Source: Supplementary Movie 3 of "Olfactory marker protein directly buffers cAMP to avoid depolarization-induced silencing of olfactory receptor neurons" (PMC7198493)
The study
The authors compare olfactory receptor neurons with and without OMP. In 300 µm frontal slices of olfactory epithelium from P0-4 mice, they record firing with a loose-patch pipette while applying odours, drugs or mechanical puffs.

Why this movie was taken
It documents the mechanical stimulus at the milder of two pressures, 20 psi (Movie 4 is 40 psi). External solution is puffed at the slice surface from a puffer pipette (tip about 20 µm), placed about 1000 µm from the recording site. In the repeated protocol, puffs last 200 ms at 2 Hz for 20 s; whether the clip covers all of it is not stated. Single greyscale panel, apparently transmitted light, with no fluorescent marker, labels, clock or scale bar. Genotype is not stated; the text cites the movie when describing OMP +/GFP heterozygous neurons. Frame interval is not given. Firing is not displayed.

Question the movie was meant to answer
What does the 20 psi solution flow do, visibly, to the slice and the recording site, if anything, and when?

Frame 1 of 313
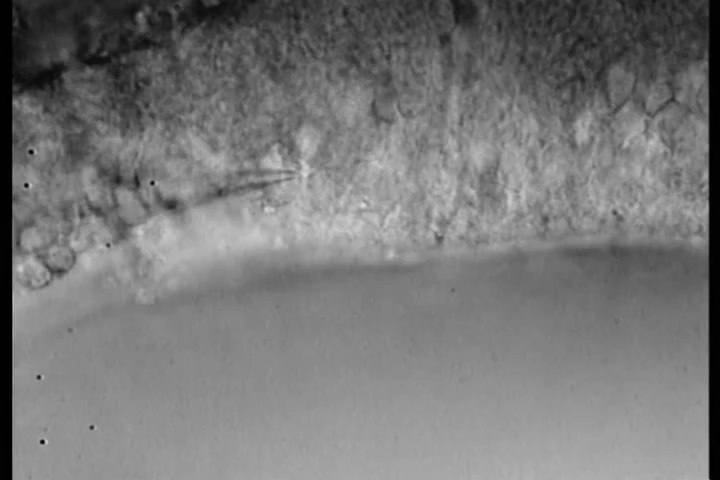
The olfactory epithelium lies here as a thick sheet of packed cells, and its smooth free edge faces a cell-free, fluid-filled space, most likely the nasal cavity. Olfactory receptor neurons span such a sheet: each sends a dendrite to the free surface, where cilia catch odorants, and an axon the other way toward the bulb. Supporting cells fill the apical zone, and progenitors sit at the base. Without a marker, cell types and OMP status cannot be told apart.

In other work, odorant receptors raise ciliary cAMP, which opens cation and then chloride channels and drives firing. Some of these neurons also respond to pressure through the same cascade, and OMP is thought to buffer cAMP. Puffed solution could therefore excite a neuron directly, or simply shove the slice and disturb the loose seal. This movie can test only the visible displacement.

The tissue looks intact and apparently undisturbed. The free edge is continuous, and the recording pipette's tip rests within the cell layer, probably against a neuron's soma. Rounded cells at one end of the edge may be loosened by slicing. The puffer, about 1000 µm away, is not evident, and one frame cannot show whether flow has begun.

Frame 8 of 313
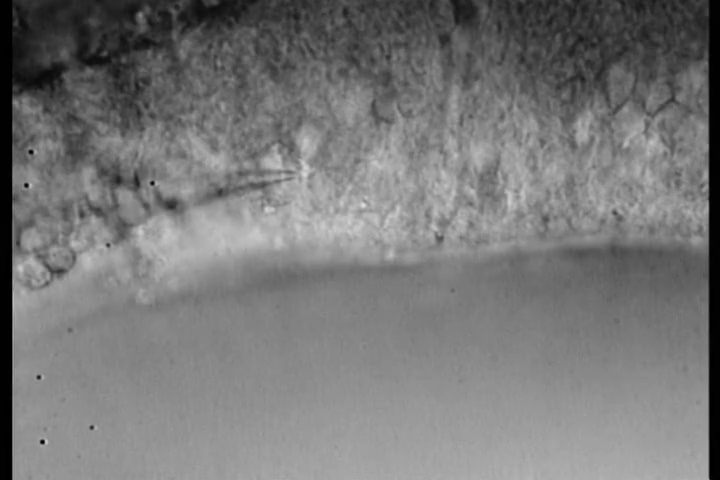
The epithelium holds still over these frames: the packed cells, the rounded cells at the end of the sheet and the pipette tip keep their positions relative to one another. The recorded neuron's soma therefore shows no visible push or pull at the contact. Either no puff has reached the slice yet, or its force is too weak to move the tissue visibly; without a frame interval or puff marker, these cannot be separated.

Only the soft fringe along the free edge varies slightly in outline, without a steady direction and without the cells beneath following. That could be mucus or cilia stirring in the fluid, or the out-of-focus slice edge, and it is too small to call a response. Mature olfactory cilia in mammals are generally considered immotile, so active beating by them would be an unlikely explanation. This stretch serves as a baseline for judging later displacement.

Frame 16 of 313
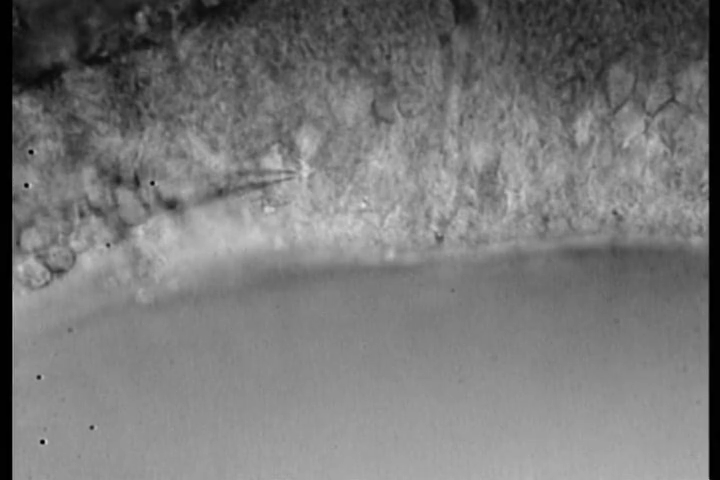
The epithelium stays still again: the packed cells, the rounded cells beside the recording pipette's shaft and the pipette tip hold their places, and the clump of loose material on the free edge neither sways nor drifts. That clump is useful, because weakly anchored debris or mucus should be among the first things a current along the surface would move. Its stillness suggests that little flow is reaching this stretch of edge, though clear fluid could pass unseen.

The fringe variation mentioned earlier does not develop into any movement here, so it was probably just flicker. The contact between pipette and neuron is not visibly strained. This either extends the pre-puff baseline or means the 20 psi puff is too gentle to shift the tissue; only a later, repeating displacement could show which. Stillness at this scale would not exclude bending of single cilia, which are too fine to resolve here.

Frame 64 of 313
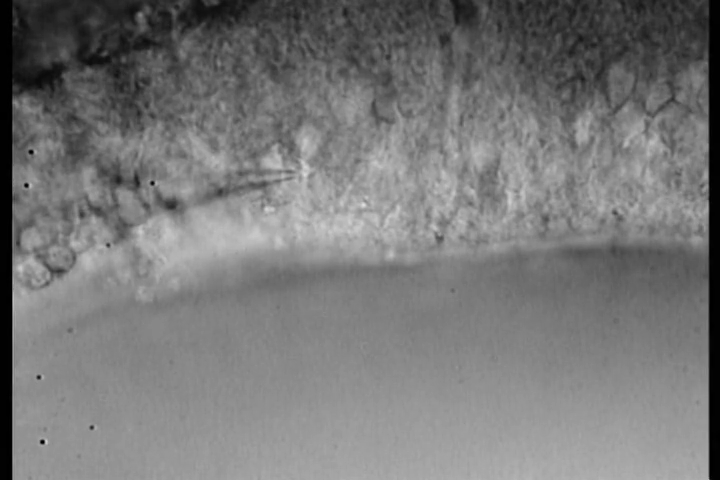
The epithelium still holds its position: the packed cells, the rounded cells at the end of the sheet and the recording pipette's tip keep the same spacing throughout, so the contact with the neuron shows no visible push, pull or slip. Only the loose material along the free edge, near the pipette's shaft, looks different. Its small lobes are somewhat clearer and slightly rearranged compared with the earlier frame, but they do not stream away or swing back and forth together.

That material, probably mucus or debris, is held far more weakly than cells joined by junctions, so a faint current could stir it without moving the sheet. Slow settling or a small shift in its focal depth would look the same, so this is not evidence of a puff. If puffs are already running, the tissue absorbs them without visible displacement. Shear on the cilia would still be possible, but neither bending nor firing can be seen here.

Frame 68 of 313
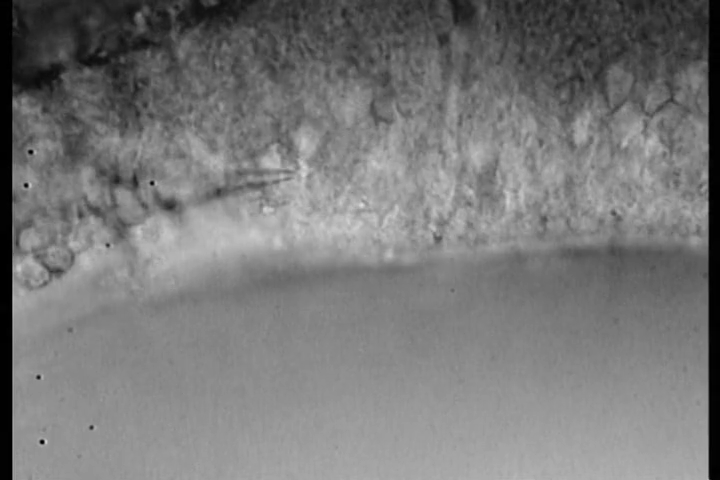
The epithelium is abruptly displaced here and springs part of the way back, the first clear sign of the puff reaching the slice. At frame 65 the cell borders blur throughout the sheet while the recording pipette's tip stays sharp and in place, so the tissue probably moved along the viewing axis, out of the focal plane. Refocusing should have blurred the pipette too. The borders stay soft at frames 66 and 67 and are sharp again by 68.

The recoil is not finished. At frame 68 the sharp sheet, including the cells at the electrode, still lies slightly along its length toward the pipette's shaft, by about 4% of a rounded cell's width. The rounded cells at the end of the sheet shift much less, so they may be anchored differently.

Fast displacement with slower recovery suggests an elastic sheet, held by junctions and underlying matrix, relaxing after the push. The loose clump at the edge recovers less: dark and rounded at frame 66, it turns pale and is still faint at 68, so it is probably still displaced or out of focus.

The tissue moved relative to the pipette, so the loose seal may have been strained briefly. The earlier stillness was therefore more likely a pre-puff baseline than absorbed puffs. A single jolt to the preparation remains possible until the movement repeats.

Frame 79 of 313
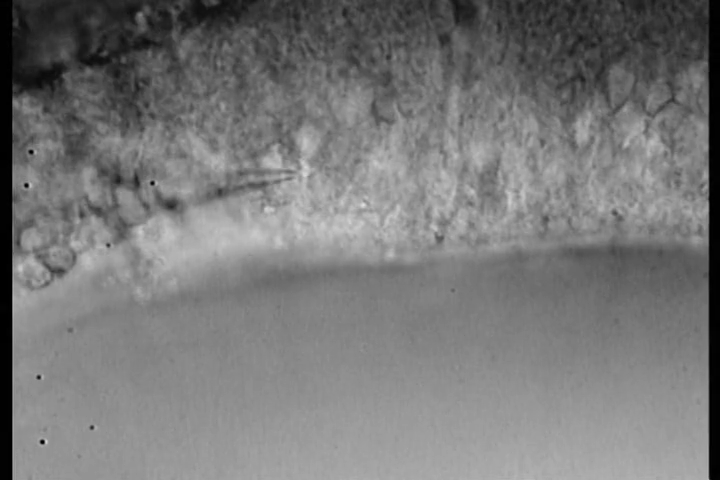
The epithelium completes its recoil and comes to rest. A small remaining offset along the sheet shrinks steadily and is almost gone by frame 71, six frames after the push began. From then on the packed cells, the rounded cells and the pipette tip keep nearly constant spacing, so the contact with the neuron shows no delayed slip. The edge clump, faint just after the jolt, gradually regains its lobes near its original place. It was therefore moved or defocused rather than swept away, and it is tethered.

Its slower return fits a soft, viscous strand, probably mucus or debris, creeping back, whereas the junction-bound sheet recovers mainly elastically within six frames. Lingering flow that holds the clump displaced could also delay it.

No second displacement appears. If the 2 Hz protocol is running, no new push 14 frames after the first onset would require recording at more than about 28 frames per second; otherwise this was a single puff or jolt. Either way, the visible displacement was transient and almost fully reversible.

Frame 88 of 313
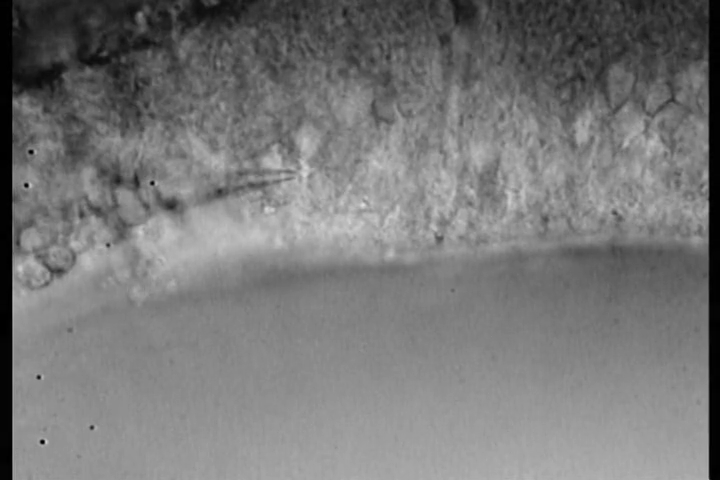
The epithelium is pushed and springs back a second time, in the same way as before, which makes a repeating puff much more likely than a chance jolt. At frame 80 the cell borders blur across the sheet and the rounded cells lose their outlines, while the pipette tip stays in place. The tissue is still soft at frames 81 and 82 but sharp by 83, so it again seems to move mainly in depth and recoil elastically. A slight offset along the sheet, again toward the pipette's shaft, fades by about frame 86.

The edge clump also repeats its sequence: it darkens, pales, then regains its lobes after the sheet has sharpened. It is therefore tethered and flow-sensitive.

The two pushes begin 15 frames apart, which would match 2 Hz if recording ran near 30 frames per second. A 200 ms puff would then last about six frames. The sheet is back in focus well before that, but its last small offset disappears only at about that time. The pipette finishes beside the same cells; brief seal strain remains possible.

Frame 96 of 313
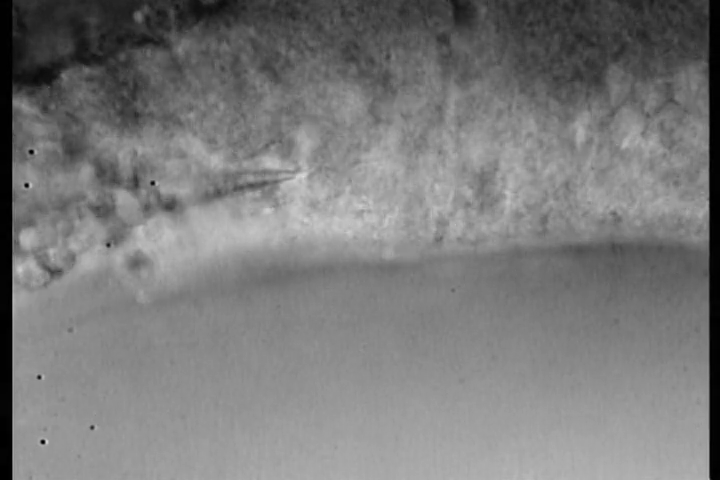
The epithelium is pushed a third time, and this interval captures both the rest before the push and the start of recoil. Through frame 94 the cells, edge clump and pipette tip hold nearly still, so the sheet had visibly relaxed from the second push. At frame 95 the cell borders are lost across the sheet and the rounded cells are barely visible, while the tip stays sharp. At frame 96 the borders are already returning, though still soft. The clump, not discernible in the blur, reappears dark and rounded, again out of step with the sheet.

The spacing, 15 frames after the second push as after the first, strengthens the case for a 2 Hz puff train. It also supports a mainly in-depth, elastic displacement that does not visibly accumulate between puffs. The recorded neuron probably shifts briefly against the fixed pipette each time, so momentary seal strain could coincide with any mechanical excitation. The tip keeps its place, but recovery is incomplete, so lasting slip cannot yet be judged.

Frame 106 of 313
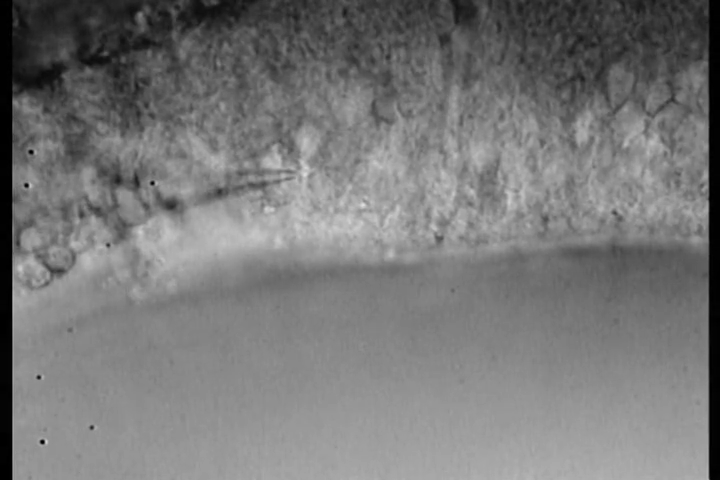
The epithelium finishes recoiling from the third push and returns to rest, with no visible slip at the recording site. Still soft at frame 97, the cell borders and rounded cells are sharp again by frame 98. The sheet, including the cells beside the pipette tip, then slides the last small distance along its length and is settled by about frame 101. The bright cells touching the tip, lost in the blur at the push, are back in the same place beside it. The recording site therefore moved with the rest of the sheet and came back, although this cannot show whether the loose seal stayed electrically intact.

The edge clump again lags: it is pale and indistinct at frame 98, then regains its lobes over roughly frames 99 to 103. If recording runs near 30 frames per second, a 200 ms puff would end at about frame 101. The sheet's large movement in depth thus seems tied to puff onset, while its small sideways offset and the clump's displacement could be held by continuing flow; slow viscous return remains possible for both. No fourth push has appeared by frame 106, as the earlier spacing would predict.

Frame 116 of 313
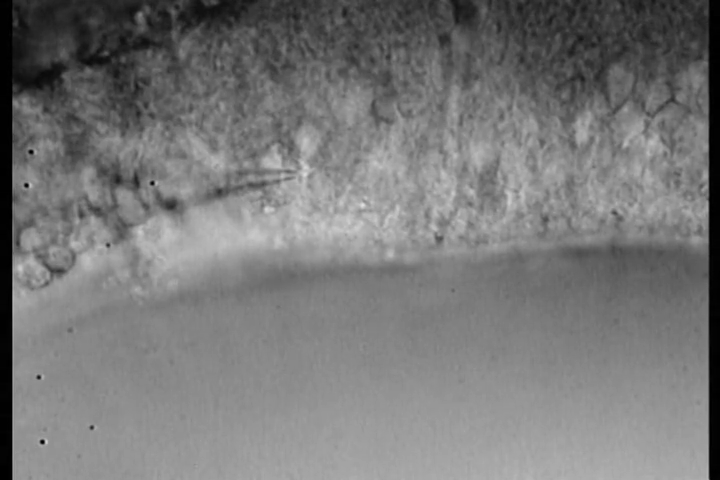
The epithelium is pushed a fourth time and recoils, on the schedule set by the earlier pushes. The sheet is still at frame 109. At frame 110 its cell borders and the bright cells beside the pipette tip dissolve into blur while the tip stays sharp. At 111 and 112 the sheet is soft, and by frame 113 it is sharp again, settling the last small distance along its length by about 116. The onset again falls 15 frames after the last one, so a regular puff train is now the best explanation, at 2 Hz if recording ran near 30 frames per second.

The edge clump is dark and rounded at frame 111, pale at frame 113 and has most of its lobes back by frame 116, again lagging the sheet.

After four pushes the tissue shows no obvious creep, tearing or slip at the recording site. The neuron therefore probably receives a similar brief displacement with each puff. If its firing changed along the train, cumulative visible displacement would be an unlikely cause so far, though small differences in depth cannot be measured here.

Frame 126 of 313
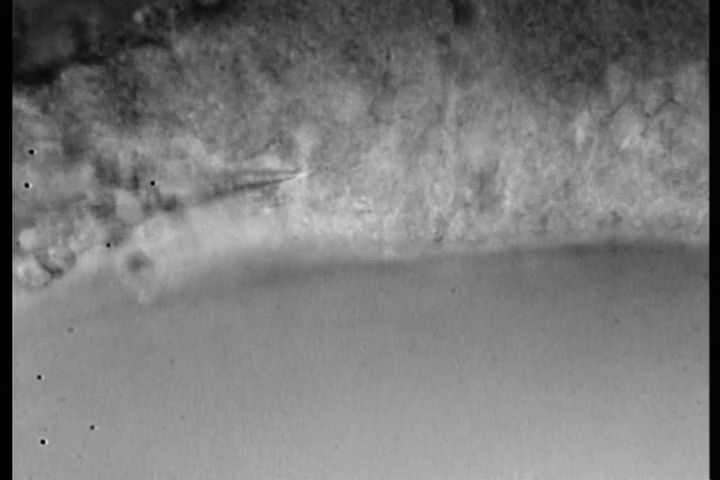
The epithelium is pushed a fifth time, after coming to rest following the fourth. From frame 118 to 124 the packed cells, pipette tip and edge clump all hold still, the clump with its lobes restored, so even the slowest-recovering material visibly relaxes between puffs. At frame 125 the cell borders vanish across the whole sheet and the bright cells beside the tip disappear, while the tip stays sharp. By 126 recoil has begun: many borders are back but soft, and the clump is again dark and rounded. Onset comes 15 frames after the fourth push, matching the train.

In the mid-sheet, a few rounded outlines stand out at frame 126 while their neighbours are soft. Cells from another depth may be in the focal plane, which would fit movement along the viewing axis.

Each push thus seems to start from nearly the same mechanical state. If the neuron's firing changed along the train, adaptation of its transduction cascade would be a likelier source than slowly accumulating tissue displacement, but firing is not shown.

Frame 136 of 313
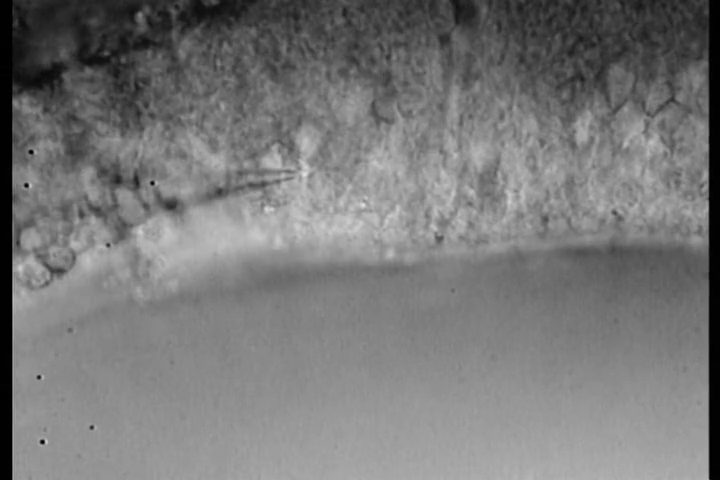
The epithelium finishes recoiling from the fifth push and comes to rest. Soft through frame 127, the cell borders, rounded cells and bright cells beside the pipette tip are sharp again by 128. The sheet still lies slightly along its length toward the pipette's shaft, and that offset fades by about frame 131, so the recording site shows no visible lasting slip after five pushes. The edge clump lags as before: pale at frame 128, it regains its lobes over about frames 129 to 133.

If recording runs near 30 frames per second, the sheet is back in focus well before a 200 ms puff would end, whereas its small sideways offset disappears at about the expected end. An elastic sheet under steady force should stay deflected, so the large movement in depth is probably a brief pressure transient at puff onset. The weaker flow that may follow could hold the sheet only slightly aside, although viscous relaxation alone could look the same. No second jolt marks the expected puff end. Flow could still shear cilia after the sheet refocuses, so firing late in a puff need not reflect large tissue displacement.

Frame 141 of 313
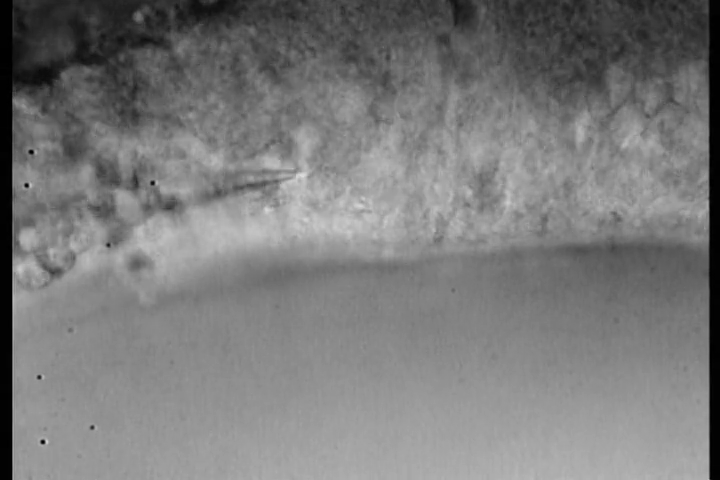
The epithelium is pushed a sixth time, and this interval catches rest, push and early recoil in consecutive frames. The sheet holds still through frame 139. By frame 140 its cell borders are lost everywhere, and the rounded cells and the bright cells at the recording site have vanished into the blur. At frame 141 many borders are back but still soft. Onset thus takes no more than one frame, and recoil starts within the next but is far from complete, as expected if a brief transient deflects an elastic sheet with some viscous drag.

At frame 140 the pipette tip stays sharp and in place while the cells around it disappear, so the tissue there moves relative to the electrode, probably in depth. The recorded cell itself probably moves too, unless the pipette partly holds it. The free edge is too blurred to exclude some sideways shift. This is when seal strain would be greatest.

The edge clump, hidden at frame 140, is dark and rounded again at 141. Onset falls 15 frames after the fifth push, and the disturbance is not weakening: the image changes about a tenth more at this onset than at the first.

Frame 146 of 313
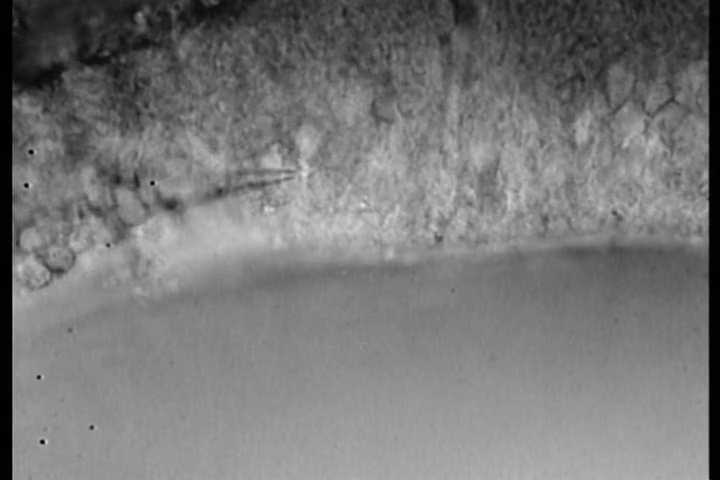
The epithelium settles from the sixth push, but not in one smooth recoil. At frame 142 the sheet is no sharper than at 141, and the free edge looks less distinct. By frame 143 the cell borders are sharp. The sheet then slides the last small distance along its length, and this offset is nearly gone by frame 146.

The softness also changes character, as after the earlier pushes: the edge clump turns from dark at 141 to pale at 142, and the small apparent shift of the rounded cells across the sheet reverses direction. In transmitted light, such a reversal can mean passing from one side of focus to the other, so the sheet may overshoot its resting depth before settling, like a damped elastic layer. A second, weaker pulse of flow could look similar.

The clump regains most of its lobes over frames 143 to 146. The bright cells at the pipette tip return to their former place, so six pushes leave no visible slip, though the neuron may be moved both ways each time.

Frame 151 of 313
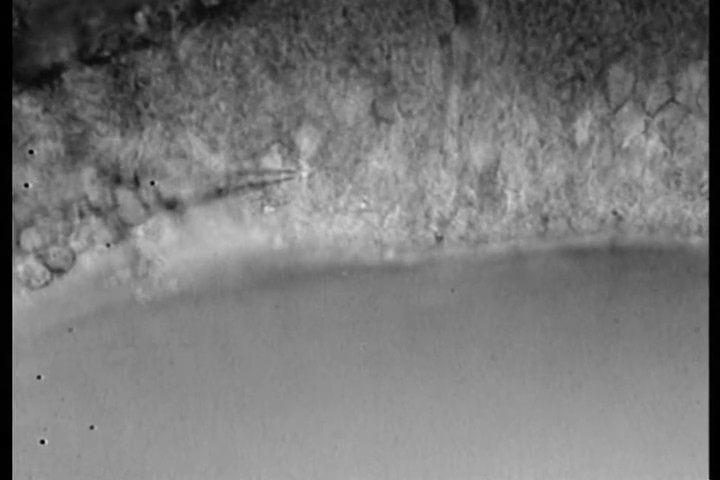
The epithelium is at rest between the sixth push and the next one, which the earlier spacing would place near frame 155. The packed cells, the rounded cells at the end of the sheet and the bright cells at the pipette tip stay sharp and in place from frame 146 to 151, so the neuron shows no delayed slip against its electrode. The edge clump completes the last part of its return and is nearly stable by about frame 150, roughly ten frames after the push and several frames later than the sheet.

If the sheet did overshoot after the sixth push, it does not keep oscillating. That fits a strongly damped layer, with fluid drag and the tissue's own viscosity probably absorbing the recoil. At about 30 frames per second, a 200 ms puff would end near frame 146, and no jolt appears there or just afterwards. The end of flow therefore leaves no separate jolt in the tissue, although gentle shear on the cilia would go unseen.

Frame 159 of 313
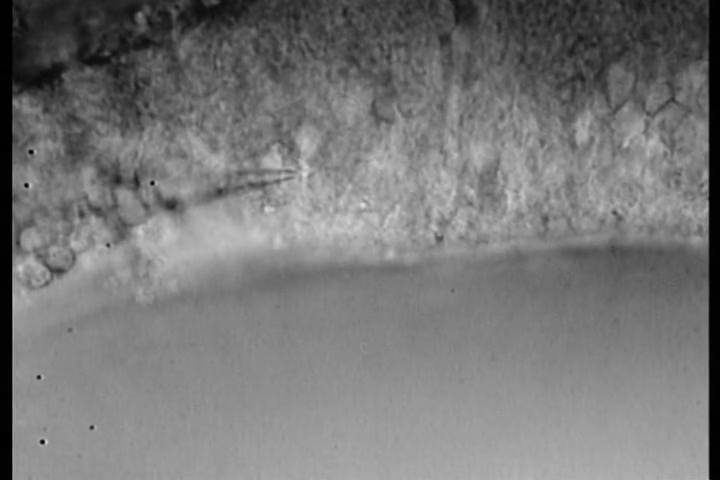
The epithelium stays at rest through the time when a seventh push was due, so the regular train has either stopped or skipped a beat. Earlier onsets came 15 frames apart, predicting one near frame 155. Yet the cell borders, rounded cells and bright cells at the pipette tip remain sharp from 151 to 159, and earlier pushes blurred the sheet long enough that one should not have been missed here.

The missing jolt supports puffs, rather than a spontaneous tissue rhythm, as the cause of the displacement. Six pushes at a presumed 2 Hz would span only about 3 s, less than the 20 s protocol, but a failed or weaker puff cannot yet be excluded.

The edge clump keeps its lobes in place. They look marginally clearer by 159, a change too small to separate from slow settling, focal drift or image flicker.

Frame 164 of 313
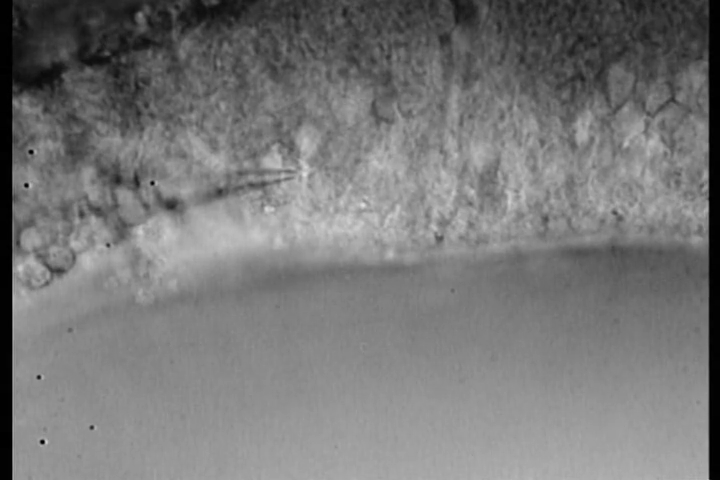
The epithelium remains at rest: the cell borders, the rounded cells at the end of the sheet and the bright cells beside the pipette tip hold their places from frame 159 to 164. The overdue seventh push has therefore not simply arrived late. This stretch cannot yet separate a stopped train from one skipped puff, because the next beat on the old schedule would fall near frame 170.

The edge clump also keeps its lobes without further change, so any slow creep back after the sixth push has ended or become too small to see. With both the stiff sheet and this weakly held material still, no flow strong enough to move either is evident. The neuron stays beside its electrode with no delayed slip, about 24 frames after the last push, so any firing at this stage would be hard to blame on visible tissue movement.

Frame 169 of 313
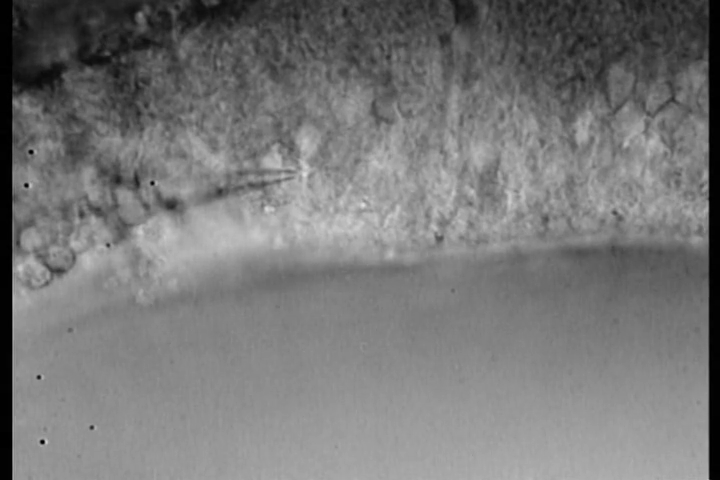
The epithelium stays at rest: the packed cells, the rounded cells at the end of the sheet and the bright cells at the pipette tip remain sharp and in place from frame 164 to 169. The edge clump also keeps its lobes, so even this weakly held material shows no sign of flow or of further creep.

This stretch ends just before the next beat of the old rhythm, near frame 170, so it cannot yet say whether the train stopped after six pushes or missed one. It does show that the sheet has settled to a stable depth after repeated loading, without slow drift against the pipette. If a push comes next, it would therefore start from much the same visible state as the earlier ones, but after a longer rest for the neuron's transduction cascade, assuming no unseen flow acts on its cilia.

